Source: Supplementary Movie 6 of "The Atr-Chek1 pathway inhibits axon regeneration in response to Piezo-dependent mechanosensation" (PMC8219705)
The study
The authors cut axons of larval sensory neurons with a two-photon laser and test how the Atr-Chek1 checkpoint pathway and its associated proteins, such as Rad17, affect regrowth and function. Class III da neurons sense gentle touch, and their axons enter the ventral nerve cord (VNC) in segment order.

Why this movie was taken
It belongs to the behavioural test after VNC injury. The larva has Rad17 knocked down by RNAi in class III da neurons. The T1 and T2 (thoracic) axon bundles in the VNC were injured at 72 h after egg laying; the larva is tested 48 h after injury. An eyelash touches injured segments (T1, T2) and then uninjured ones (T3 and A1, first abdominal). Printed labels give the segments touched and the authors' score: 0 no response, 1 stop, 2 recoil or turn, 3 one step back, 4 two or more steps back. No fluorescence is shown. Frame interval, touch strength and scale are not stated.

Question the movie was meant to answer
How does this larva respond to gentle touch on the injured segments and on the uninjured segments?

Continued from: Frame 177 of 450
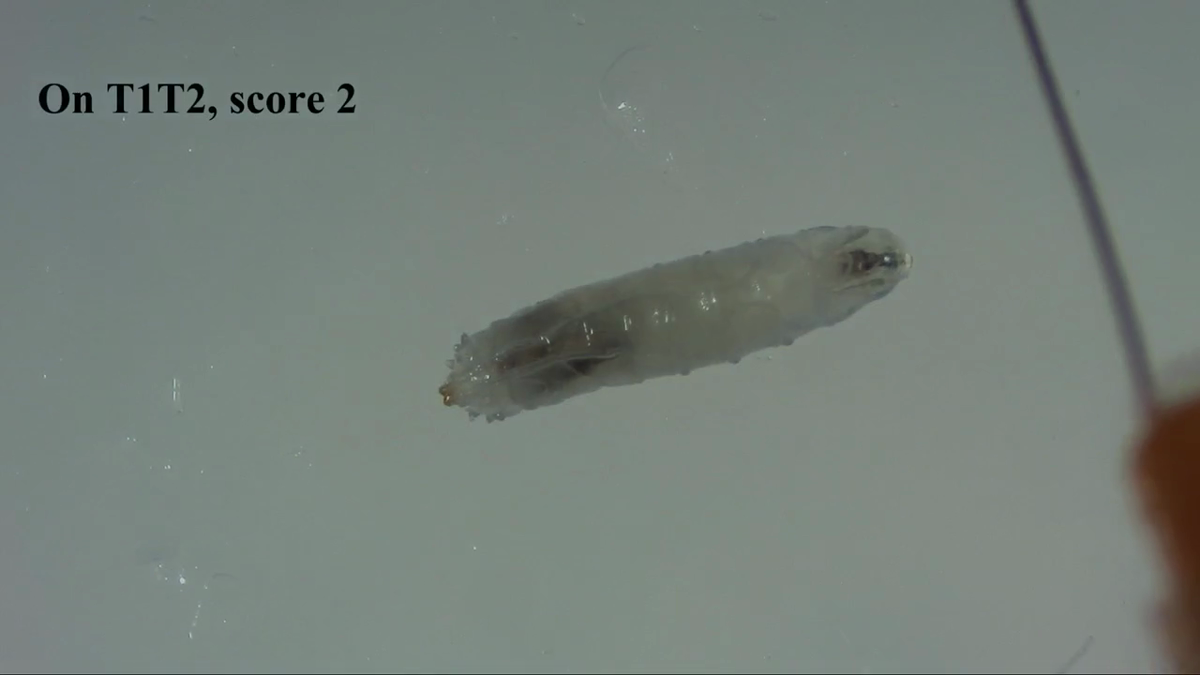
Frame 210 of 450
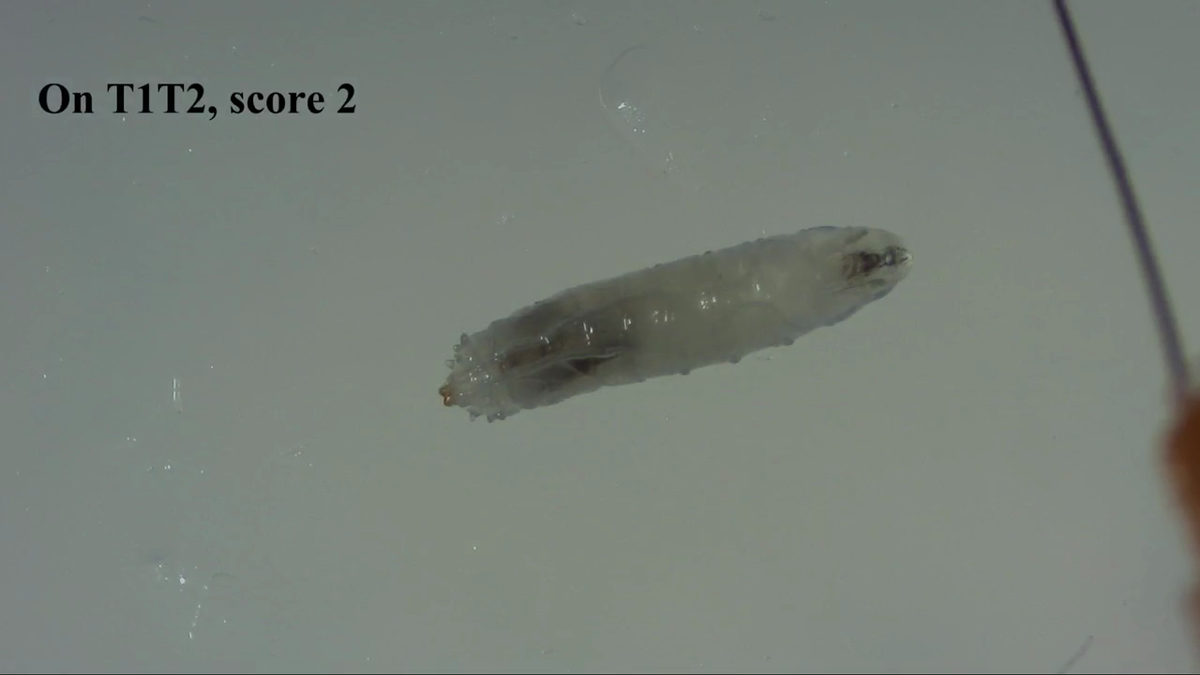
The larva holds its pause with the eyelash well clear of it. Tail, gut contents, midbody and head outline keep their positions throughout, and only the mouth hooks change slightly at the tip, which may be a small movement of the mouthparts. Because the eyelash keeps moving during this time, the stillness is the animal's own and not repeated video frames.

The rearward drift has therefore ended, and neither forward nor backward crawling has replaced it. Probably the crawling circuits are quiet while resting muscle tone and internal pressure keep the body extended. The tail has now been still for about 40 frames, longer than the roughly 25-frame lull that followed the first stroke. This fits touch input suppressing locomotion for a while. A spontaneous rest remains possible, since larvae also stop without being touched, but before the first touch this one was already creeping forward. The absence of a backward step still agrees with score 2, which rests on the earlier small recoil, and nothing here adds evidence on whether T1/T2 axons have reconnected.

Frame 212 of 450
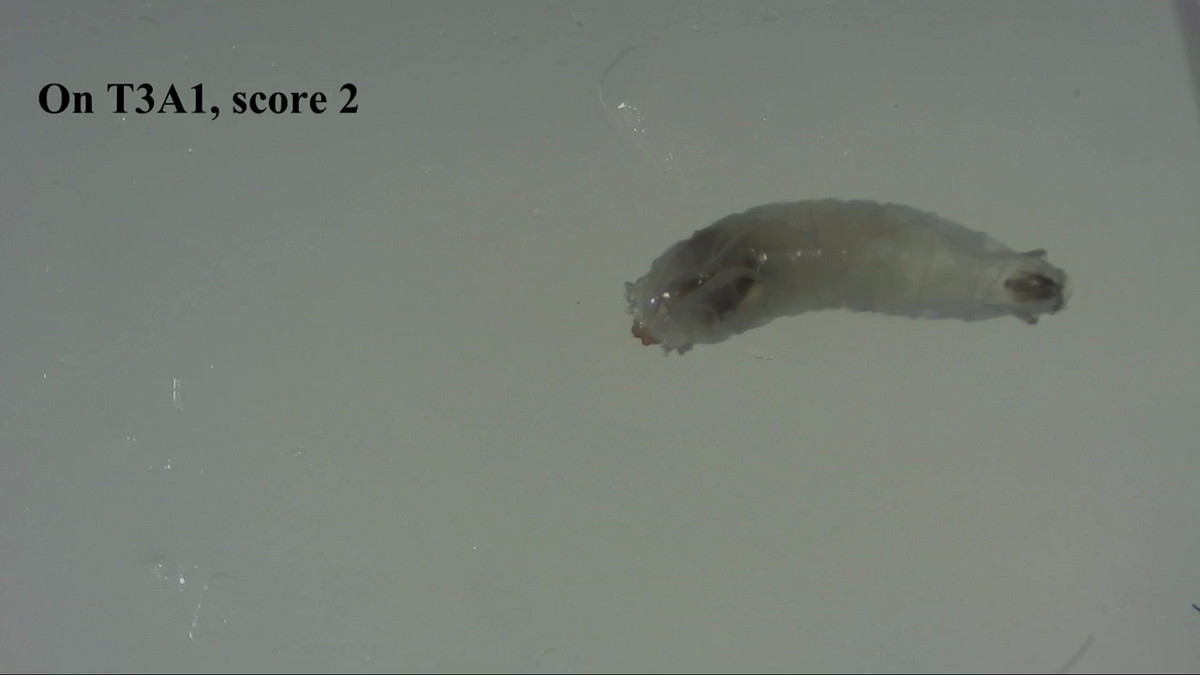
The test now moves to the larva's uninjured segments, T3 and A1, whose class III axons should still reach the VNC and so show what this animal does with intact touch input. The larva holds still until the label changes, then appears in a new place and posture in a single frame. This is a cut, so none of the change is a reflex. It lies well headward of its earlier position among the same marks on the dish, so it probably resumed crawling off camera, although it could have been repositioned.

The eyelash is far from the body, yet the trunk is already bent and the mouth hooks are drawn in, leaving the anterior spiracles projecting beside a blunt head. Unequal muscle contraction on the two sides probably makes this bend, perhaps as part of steering. Since a turn can score 2, only a change in the bend after contact should count. The matching printed scores suggest similar T1/T2 and T3/A1 responses, but one clip each cannot establish recovery.

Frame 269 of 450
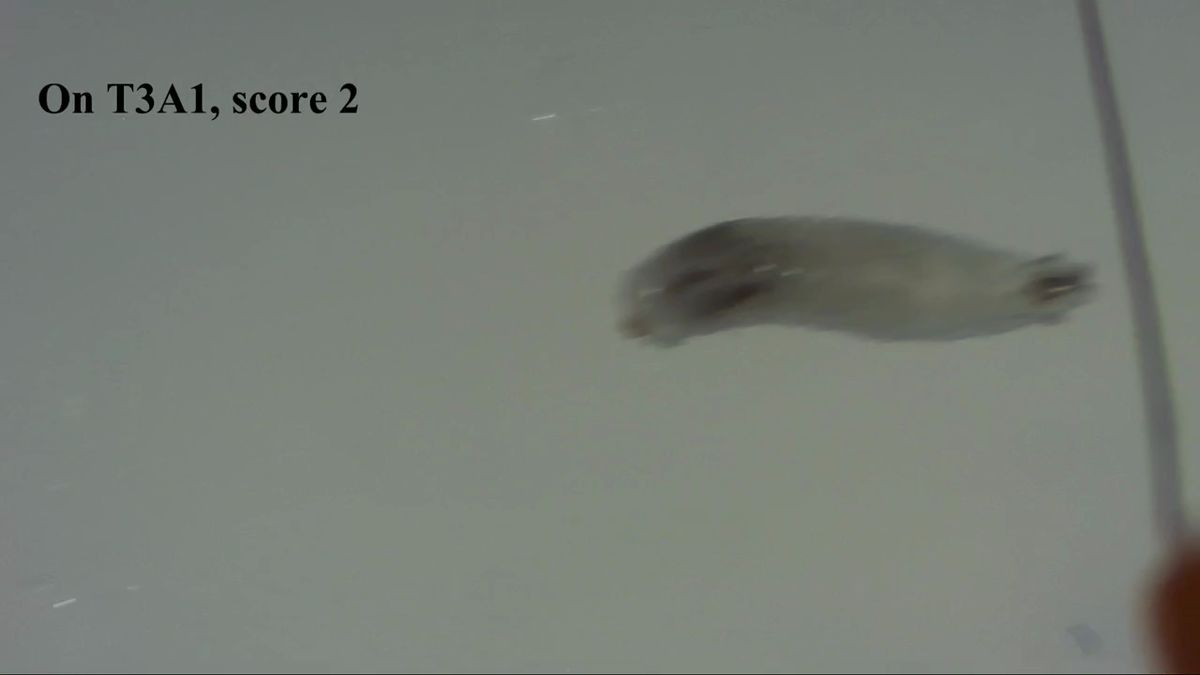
The larva crawls forward before anything clearly touches T3 or A1, so this is baseline behaviour and not a response of the control segments. The head extends first and pushes out its mouth hooks, then the tail follows. Against fixed dish marks the head gains about a quarter of body length and the tail nearly a fifth. The dark gut contents run ahead of the tail, and the bent trunk straightens somewhat. This is probably one complete forward stride, in which contraction of the rear segments drives body fluid and gut forward and extends the thorax, although no segmental wave is resolved.

The eyelash waits ahead of the animal, and the extending mouth hooks reach or overlap it. The head then bends to one side and keeps advancing. The hair stays out of focus and is probably held above the head, so contact is unproven. If it did touch, the site was the head and not T3/A1, and no recoil followed. The bend is more simply steering or head casting.

The final sudden displacement is not crawling: the blurred animal is carried toward its tail side together with the dish marks. The printed score of 2 still needs a response to later contact on T3/A1.

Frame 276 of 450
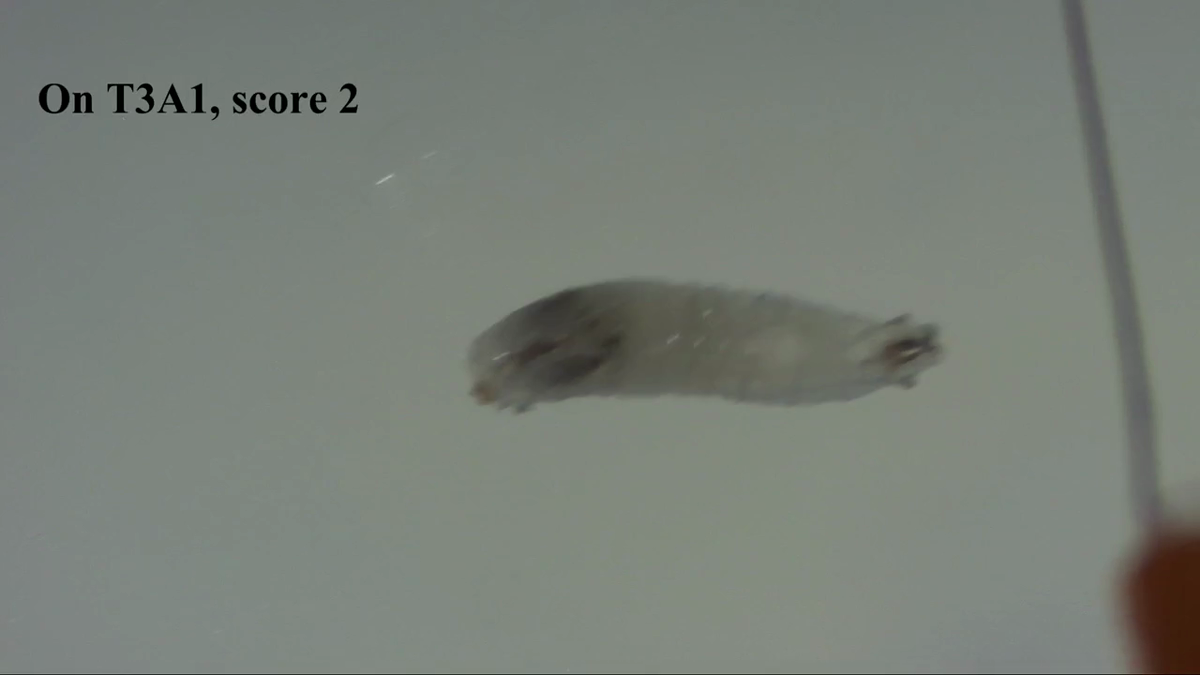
The larva makes no clear movement of its own: head, tail and dish marks travel together by nearly the same amount, about a third of a body length. The eyelash shifts far less, so the dish is probably being slid beneath it, and the animal is carried passively. Body length and the trunk bend stay almost constant, and segment folds appear only because motion blur eases. The body wall probably holds this posture by muscle tone, but the interval is too short to call it a pause. The larva shows no visible startle to the displacement.

The narrow end nearer the eyelash carries the dark mouthparts flanked by likely anterior spiracles, while the orange-brown posterior spiracles and gut contents mark the other end. The slide takes the head away from the hair, which is now clear ahead of it, leaving T3/A1 untouched. The score of 2 still lacks its stimulus.

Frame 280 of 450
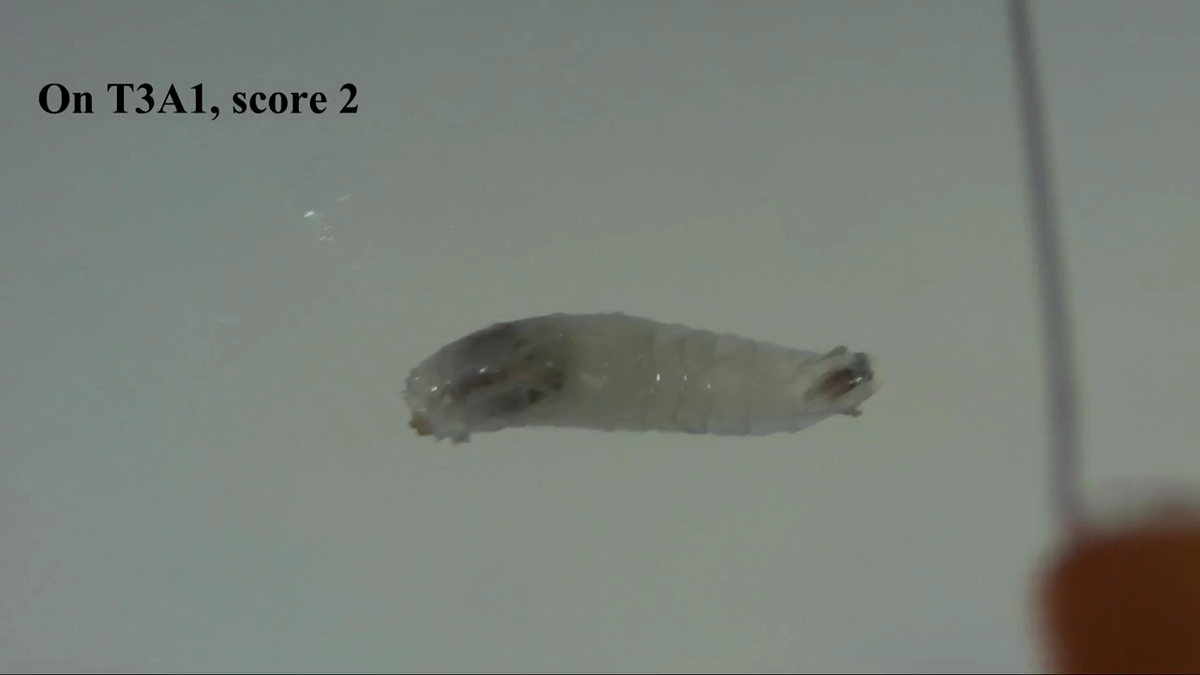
The larva still makes no clear movement of its own, and its T3/A1 touch neurons remain unstimulated. Both ends of the body shift together with the dish marks, while length and trunk bend stay nearly the same. The eyelash now shifts by a similar amount and keeps its gap ahead of the head. A moving view would look like this, but the hair had stayed behind when the dish marks moved just before, so the dish is more likely still being slid while the hand follows. Either way the lack of startle says little about the animal's sensitivity, because being carried with the dish need not press on its cuticle. The first few frames are nearly identical and may be repeats, so they cannot establish a behavioural pause either.

As blur eases, paired brown internal bars, probably the cephalopharyngeal skeleton that carries the mouth hooks, show more clearly between the likely anterior spiracles. Papillae and orange-brown posterior spiracles mark the opposite end. T3/A1 should lie a short way behind the head, and the present posture is the baseline for judging a recoil or turn.

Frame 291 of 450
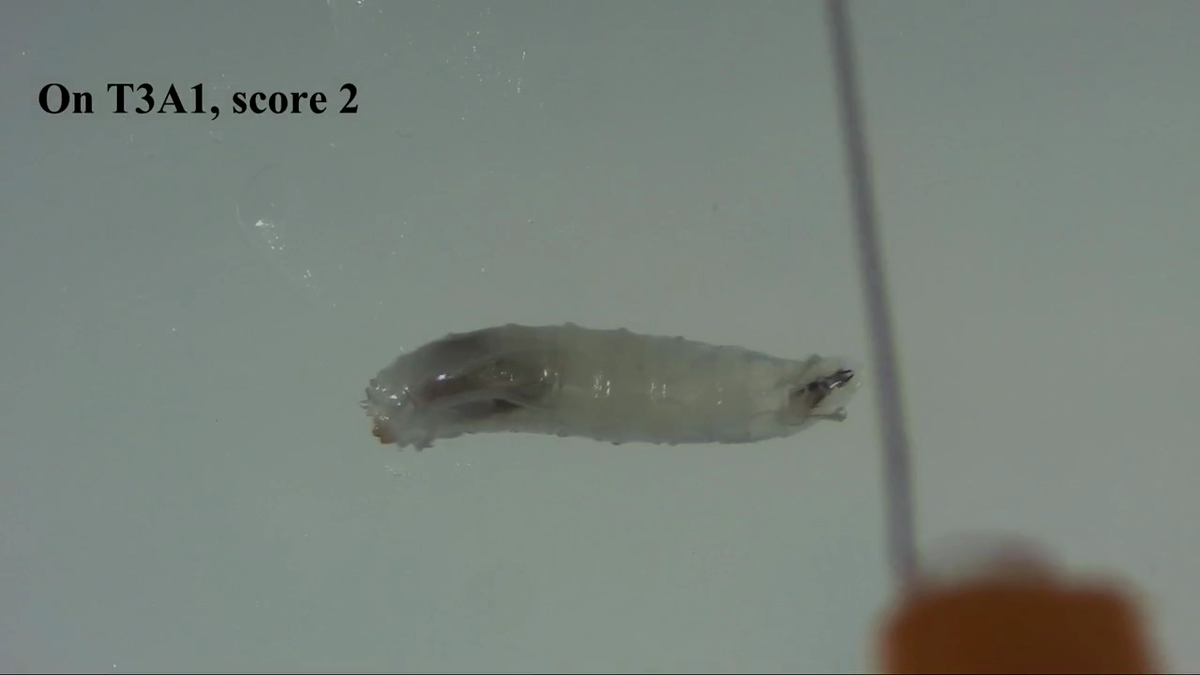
The larva starts to extend forward on its own before any touch reaches T3/A1. The field is still drifting, but the body's own change stands out from it: the animal lengthens by about three to four percent, the head advances relative to the dish marks more than the tail does, and the dark gut contents move headward relative to the tail. The front end first looks blunt, with a pale rounded tip, and the mouth hooks then push out as sharp dark points at the end.

This looks like the protraction phase of a forward stride. Anterior longitudinal muscles probably relax while internal pressure and mouthpart muscles drive the head and hooks forward, which would also explain the smoother segment folds. No contraction wave is resolved, so head probing remains possible.

The eyelash approaches the head and leaves a narrow gap. The extension toward it is baseline behaviour, and the score of 2 still lacks its stimulus.

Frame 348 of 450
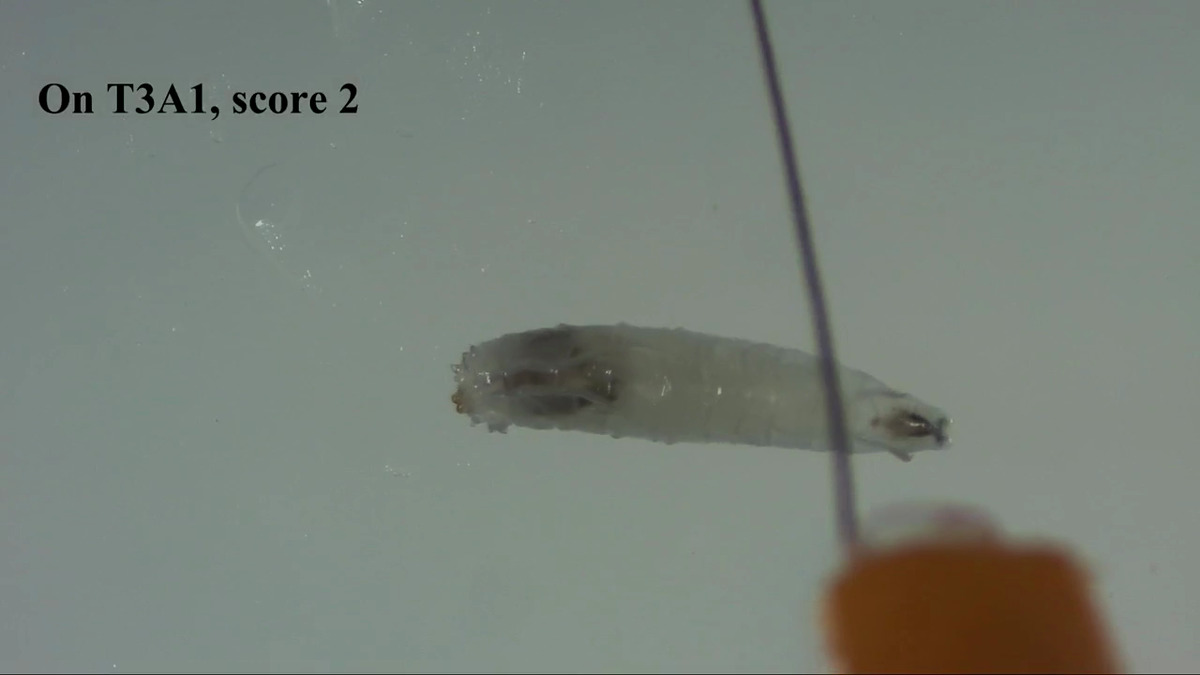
The larva crawls headward beneath the eyelash, which comes to lie behind its anterior spiracles. Against fixed dish marks it advances by nearly a fifth of its body length. The head extends first, the tail then catches up while the head holds and the hooks retract, and the head and hooks push out again. The tail then stops and the dark gut contents slide rearward by about a tenth of body length, as they did at the end of an earlier stride. This sequence supports my earlier reading of a forward stride, with posterior contraction probably helping to drive the next head extension, although no segmental wave is clearly resolved.

The head also swings across the body axis, but the hair is still blurred and probably above the cuticle, so this looks like steering rather than a touch-evoked turn. Because progress nearly stops before the hair sharpens, and the gut slide is part of the stride, a lull between strides is likelier than a response to contact.

The hair ends across the trunk a short way behind the anterior spiracles, plausibly at T3/A1, where uninjured class III neurons should sense it. It is still slightly soft in focus and no dent shows, so contact is not proven, and no recoil follows yet.

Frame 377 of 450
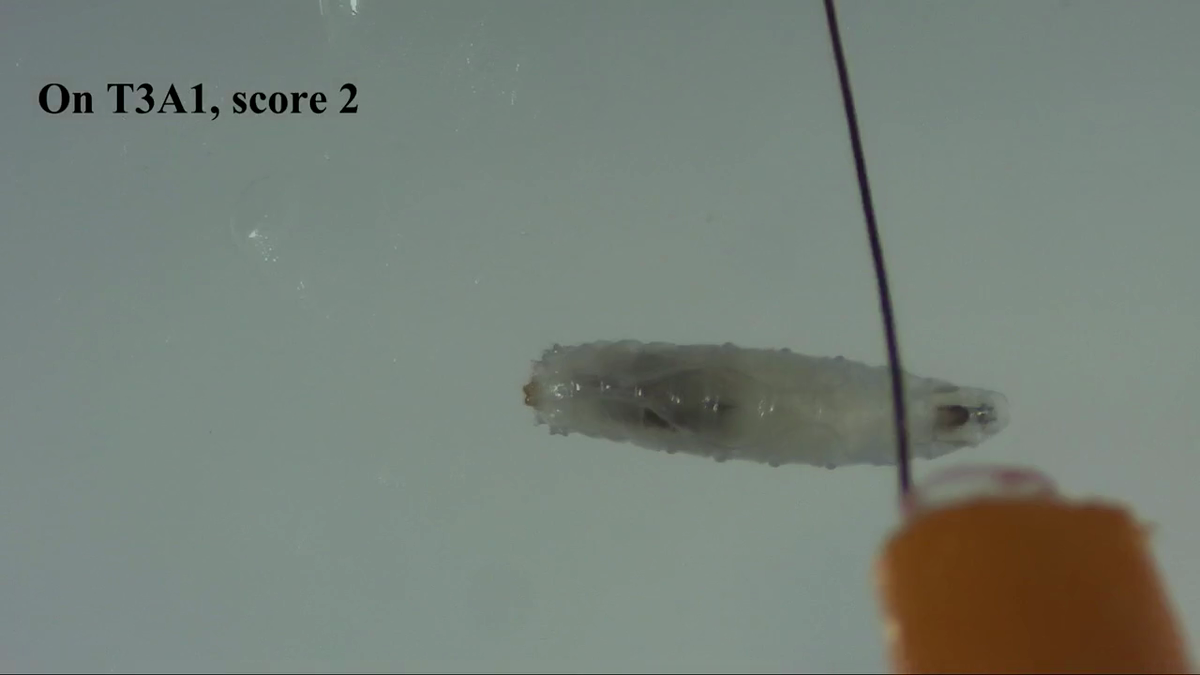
The larva keeps crawling under the hair, and its T3/A1 neurons probably receive their first firm touch only at the end. Against nearly fixed dish marks, the tail advances by about 14 percent of body length and the head by about 10 percent. The dark gut contents move headward even relative to the tail, as expected if posterior contraction and internal pressure drive the stride.

The head swings across the body axis and thrusts out its mouth hooks while the hair is still out of focus, so this turn looks like steering and should not earn the score. The hair becomes crisp and bowed only at the end, a short way behind the probable anterior spiracles.

As the hair comes down, head advance stops, the head straightens and the hooks draw in, while the tail still creeps forward. This could be early touch-evoked arrest, but earlier strides ended with similar hook retraction. No rearward recoil is visible yet.

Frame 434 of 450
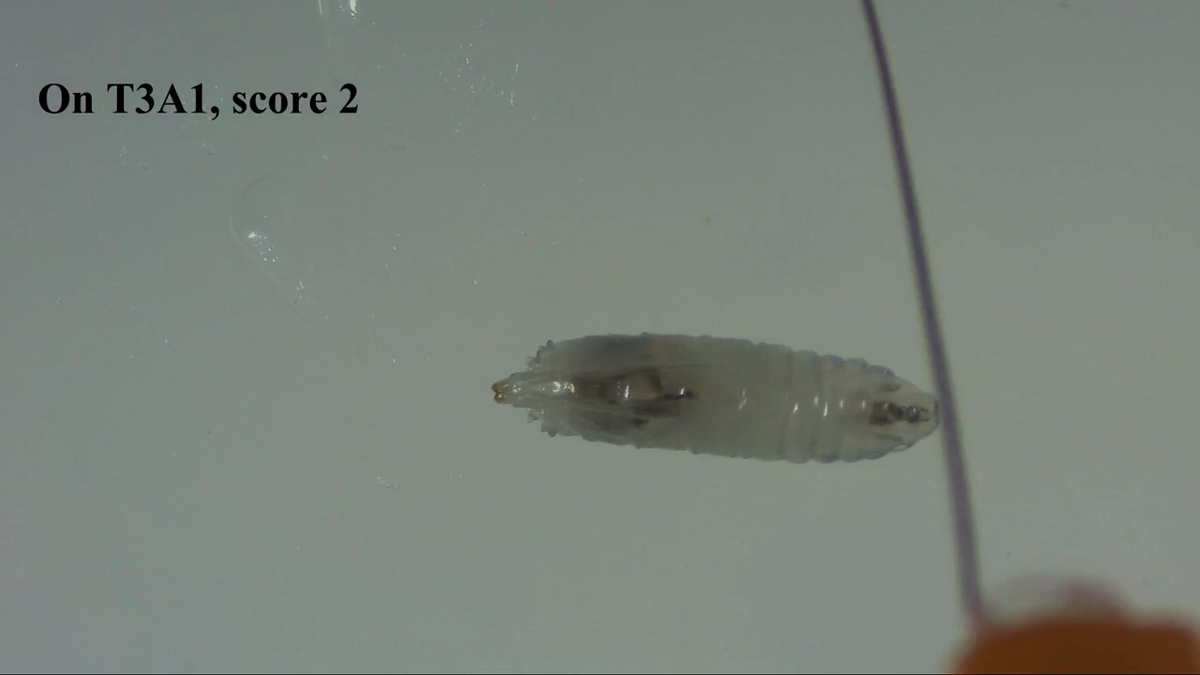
The larva now gives a clear recoil from touch on its uninjured segments. The head first extends again under the crisp hair and pushes out its hooks, so the apparent arrest I noted at frame 377 was only a lull. The tail then stops, and the gut contents slide rearward as at the end of earlier strides. The hair now kinks where it crosses the body, so it is pressing on the cuticle, plausibly at T3/A1.

The body-wall segments just behind the hair fold up while the head is still extended. The thorax then shortens and the head pulls back by nearly a quarter of body length, most of it in one quick phase. The tail creeps rearward from about the time the folds form and then makes a larger jump after the head, about seven percent in all, leaving the posterior spiracles protruding. The hair stays almost in place during the head withdrawal, so the larva's own anterior muscles must be doing the shortening.

Intact T3/A1 class III axons are probably switching motor circuits from forward drive to contraction around the touched segments, with internal pressure pushing out the tail. The first folds may instead belong to the forward wave, which touch then stops from passing out at the head. The tail's jump also comes as the hair begins to lift, so release may add to it. No complete backward step follows, and the head re-extends slightly as the hair sweeps off over it, in keeping with score 2.

